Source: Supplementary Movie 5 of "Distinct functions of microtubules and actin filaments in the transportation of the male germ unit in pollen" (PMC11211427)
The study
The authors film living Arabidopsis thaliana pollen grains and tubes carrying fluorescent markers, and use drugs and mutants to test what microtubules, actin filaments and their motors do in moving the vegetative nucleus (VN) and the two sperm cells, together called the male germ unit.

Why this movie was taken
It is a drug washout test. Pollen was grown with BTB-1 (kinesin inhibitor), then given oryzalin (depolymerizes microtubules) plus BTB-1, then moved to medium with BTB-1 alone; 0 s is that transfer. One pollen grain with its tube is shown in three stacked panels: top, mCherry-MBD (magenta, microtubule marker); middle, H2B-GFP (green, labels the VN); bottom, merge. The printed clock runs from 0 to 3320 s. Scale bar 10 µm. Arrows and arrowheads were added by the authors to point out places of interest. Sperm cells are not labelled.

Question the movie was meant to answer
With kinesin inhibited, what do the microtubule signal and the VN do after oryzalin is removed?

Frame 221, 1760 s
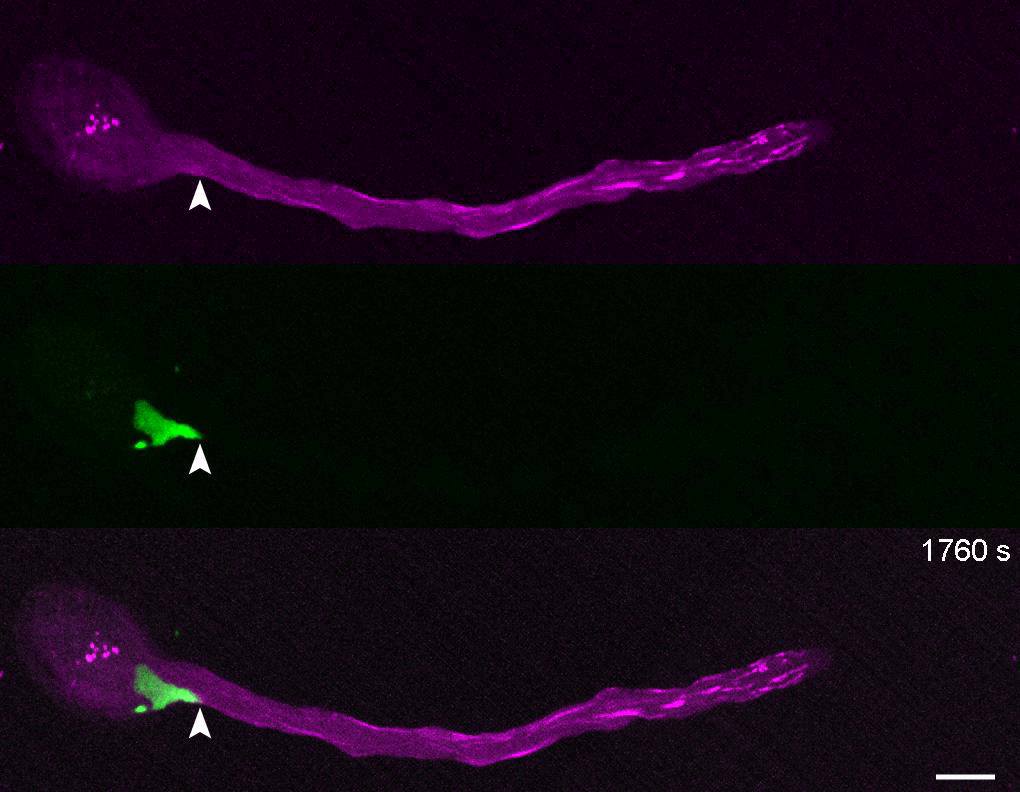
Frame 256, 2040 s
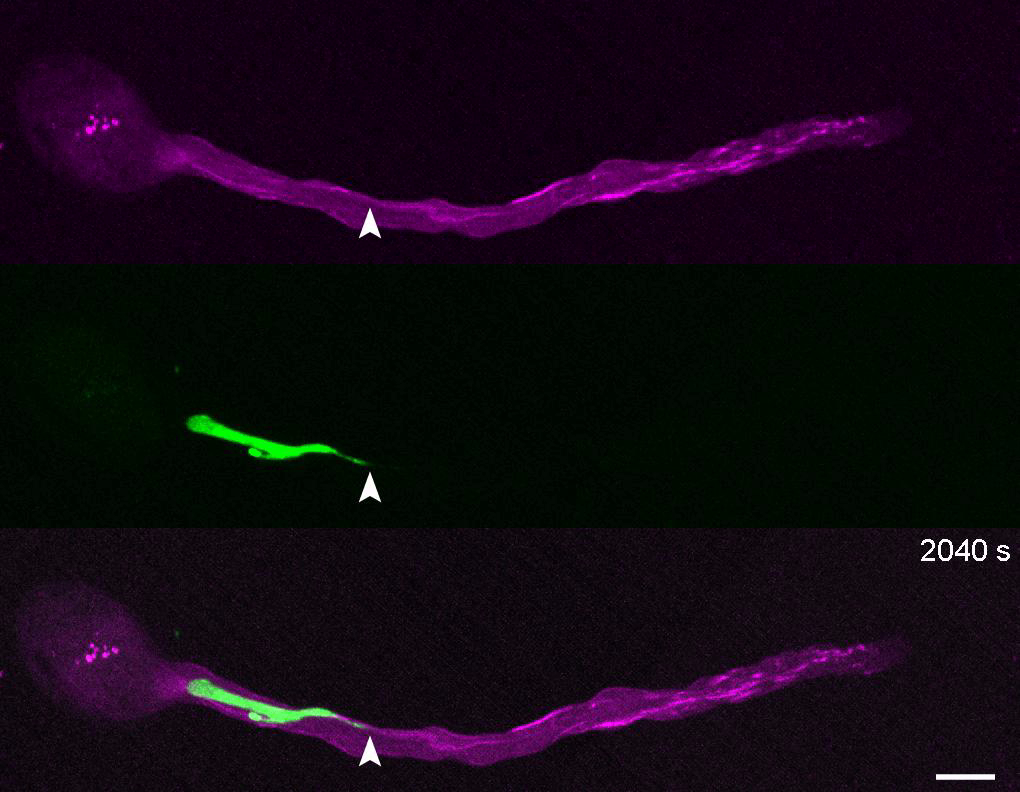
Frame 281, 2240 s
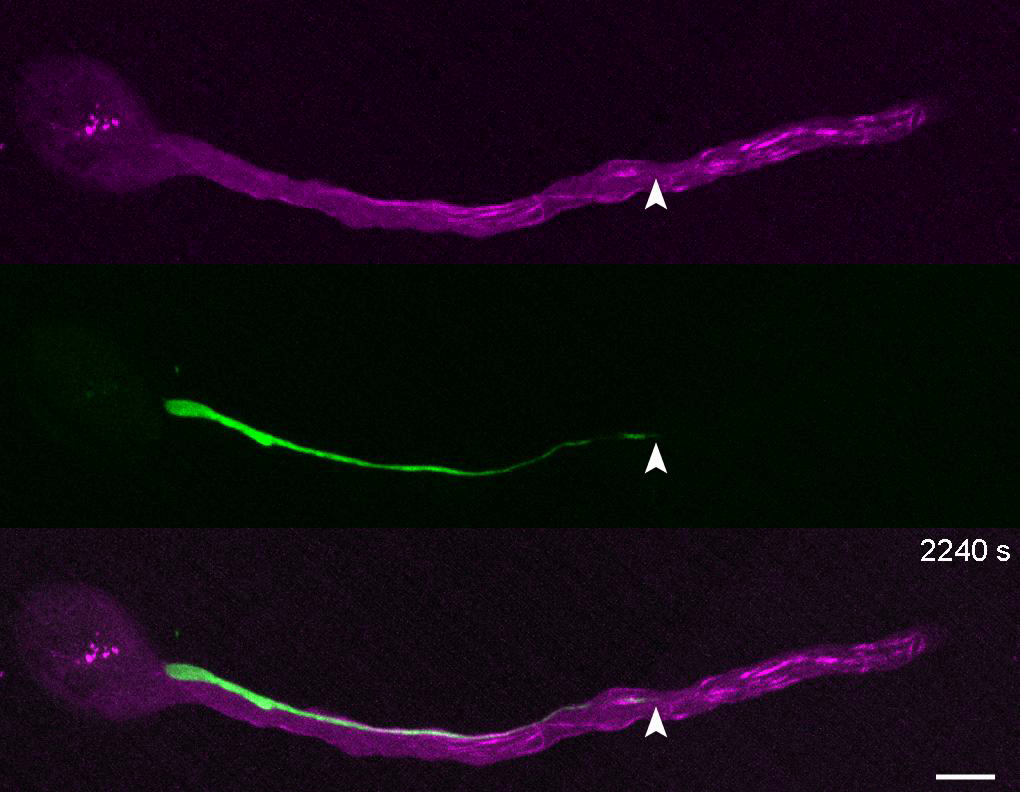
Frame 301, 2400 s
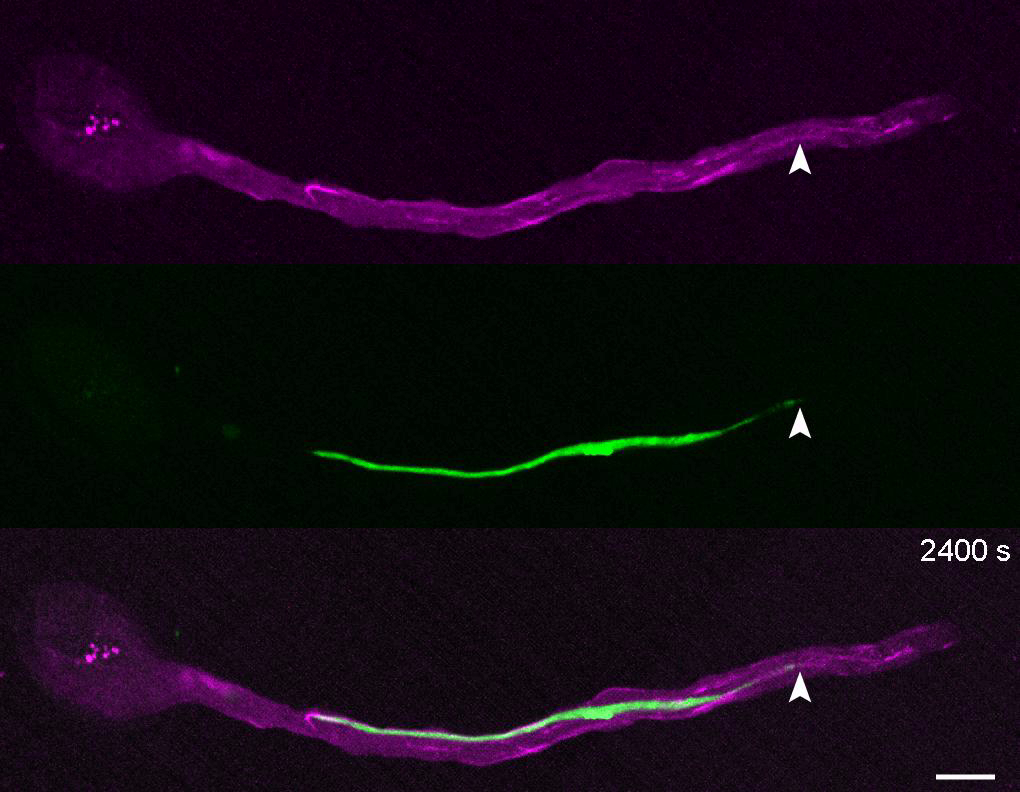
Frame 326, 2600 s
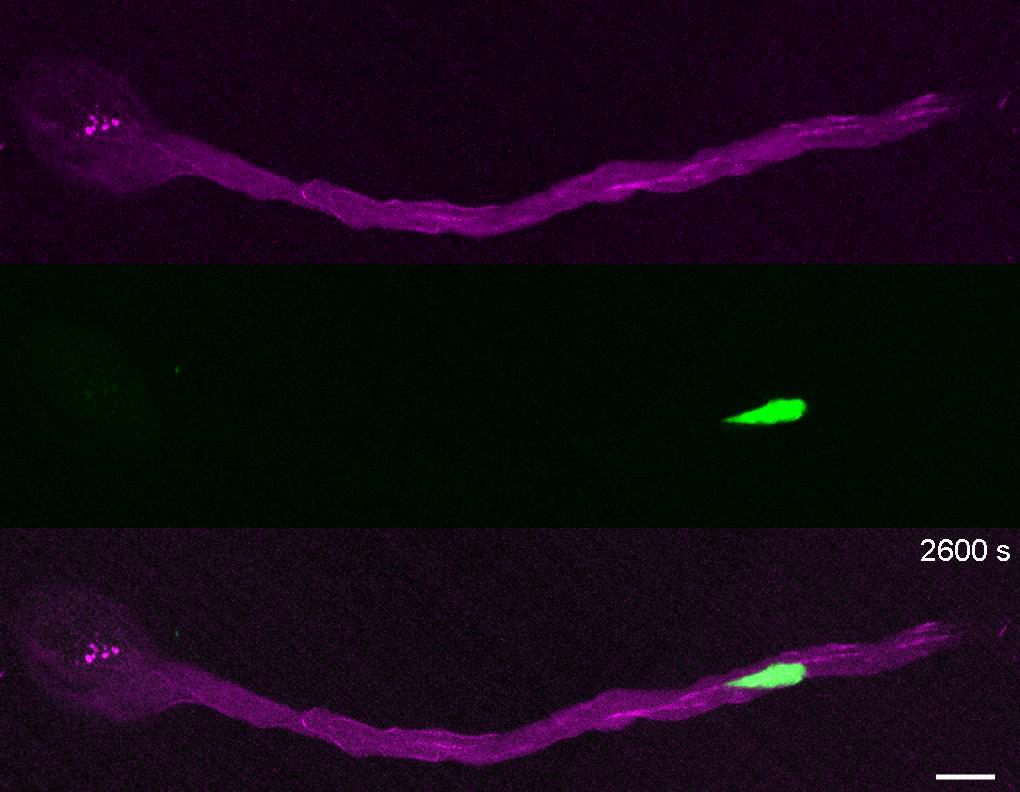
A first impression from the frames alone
The VN may tear away from a trailing body, possibly the sperm cells, as its rear is released. Seen: at about 2320-2360 s an mCherry-MBD body lies in the tube base just behind the VN, whose rear ends in a dim, frayed H2B-GFP tail. By 2400 s the rear has jumped about 15 µm forward. The body stays behind with a faint, round H2B-GFP spot beside it. The spot lingers at 2440 s and then disappears. Known: sperm cells normally follow the VN while physically linked to it, and in Arabidopsis tubes they can carry a microtubule cage. Inference: the tail was a loaded tether that failed, leaving the sperm cells or a pinched-off piece of VN behind. This would mean that pulling on the VN can exceed the strength of the germ unit's link. Alternatives are an unrelated streaming aggregate and an out-of-focus piece of VN.

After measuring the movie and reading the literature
Faint speck left behind a stretched pollen nucleus
In one filmed pollen tube, a faint speck of nuclear dye stayed near the grain for about two minutes after a highly stretched nucleus drew its rear forward; nothing in the movie can show whether it tore off, or whether sperm cells were left behind.

The tests that could show a torn link - a sperm marker, a nuclear-envelope marker and full-depth stacks - are not in this movie. What follows is one event in one tube, and its cause is untested.

Kinesin is inhibited while microtubules regrow. The vegetative nucleus (VN) enters the tube as a long strand and draws its rear forward. The first reader saw a magenta body and a faint green spot left behind, and suggested a failed tether.

The things described are there. A magenta body of about 6.6 x 3.2 µm lies in the tube base at 2360 s and stretches to about 10 µm by 2440 s. The VN rear moves 13 µm between 2360 and 2400 s. A green spot remains for three images, 2400-2480 s, at 29, 24 and 21 grey levels against about 10. It drifts tipward, then about 7 µm grainward.

The spot most likely came from the VN. At 2360 s the VN's dim rear overlaps its position at similar brightness, the magenta body carries no green, and the H2B-GFP line marks the VN. Separate-looking VN pieces occur in 20 of 84 images here, 7 of 93 in the washout without BTB-1 and 19 of 30 in an untreated tube. Two measurements weaken this. Those pieces are nearly all ahead of or beside the VN; behind it, I count only this event, and 0 of 2 other movies show one. And at 2360 s the patch is diffuse and lies beside the sharp tail, so it may already have been a separate object. No thread joins spot and VN, but a thin or defocused one would be missed.

The force argument is weak: later rear steps of 9, 15 and 27 µm include two larger than 13 µm.

Whether the magenta body is the sperm cells is open. Its size and place behind the VN fit, and the paper shows MBD signal around sperm in grains. It is lost at 2480 s, and late streaks behind the VN do not show where sperm cells went.

The paper does not report the event; Fig. 5m skips 2400-2480 s and crops elsewhere. It does show large VN-sperm gaps under oryzalin and proposes that mismatched sperm cells drag and deform the VN. VN-sperm separation is also known from wit12 tubes. What remains new is one unidentified spot.

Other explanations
1. Sperm link torn, sperm left in the base (about 10%). For: a body of sperm-like size lies behind the VN; the VN rear is 17 µm beyond the spot-side body by 2440 s. Against: no sperm marker; the spot is not in the body, and mCherry at the spot is near local level (90 against 83, 68 against 79, 89 against 78); the body is lost at 2480 s; VN and sperm are far apart and close again under oryzalin, so a gap is not a rupture.
2. Sperm still linked but out of focus (about 40%; compatible with the best reading). For: even the whole VN disappears at 640, 1600 and 1680 s. Against: late streaks behind the VN (3080-3320 s) look like microtubule bundles and do not keep step with it.
3. Magenta body is an aggregate or streaming cytoplasm (about 50% for the body). For: it splits and stretches. Against: it lies near the VN repeatedly.
4. Spot is a separate vegetative-cell object with weak green signal, unrelated to the VN (about 20%). For: diffuse patch beside the tail at 2360 s; later grainward drift. Against: no such patch at 2320 s.
5. Elastic recoil of a loaded tether (about 15%). For: 2, 13, then 4 µm steps. Against: larger later steps.
6. Noise or codec artefact (<2%): three successive images well above background.

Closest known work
Nearest: PMC11211427 (the source, opened). Same cell and movie; proposes that mismatched sperm drag deforms the VN, shows VN-sperm gaps under oryzalin, and cites older work in Galanthus and tobacco with larger VN-generative cell distances after microtubule inhibition. Left as new: only a spot left behind the VN in one tube, of untested nature.
PMC7529407 (opened at passages): VN-sperm separation grows with time in wit12 tubes; no rupture or VN fragment in the passages read.
PMC8062503 (opened at passages): wit1 wit2 with SC-cal, VN and sperm stay basal and are sealed off by a callose plug; no tearing in the passages read.
PMC7921805 (opened at passages): KCH kinesin tug-of-war model for sperm movement; no detachment in the passages read.
PMC11286290 (not opened; abstract opening only): VN-sperm linkage in gum mutants.

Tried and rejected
Sperm nucleus as the green spot: unlikely, since the magenta body has no GFP above its surroundings in the tube base and the line labels the VN. Spot as part of the magenta body: little support (pixel correlation 0.13, -0.02, 0.30). Rear jump as a unique release: later steps are larger. Thread: none above control, but a dim or defocused one would be missed. A second detached rear piece at 1200 s: at high contrast it looks continuous with the VN, so not counted. Tracking the body after 2440 s: not possible. A curved mCherry line appears at x about 300 px at 2400 s, where the VN rear then lies (arc maximum 131 to 235), and persists; its nature is unknown. The first piece-counting script gave no output and was replaced.

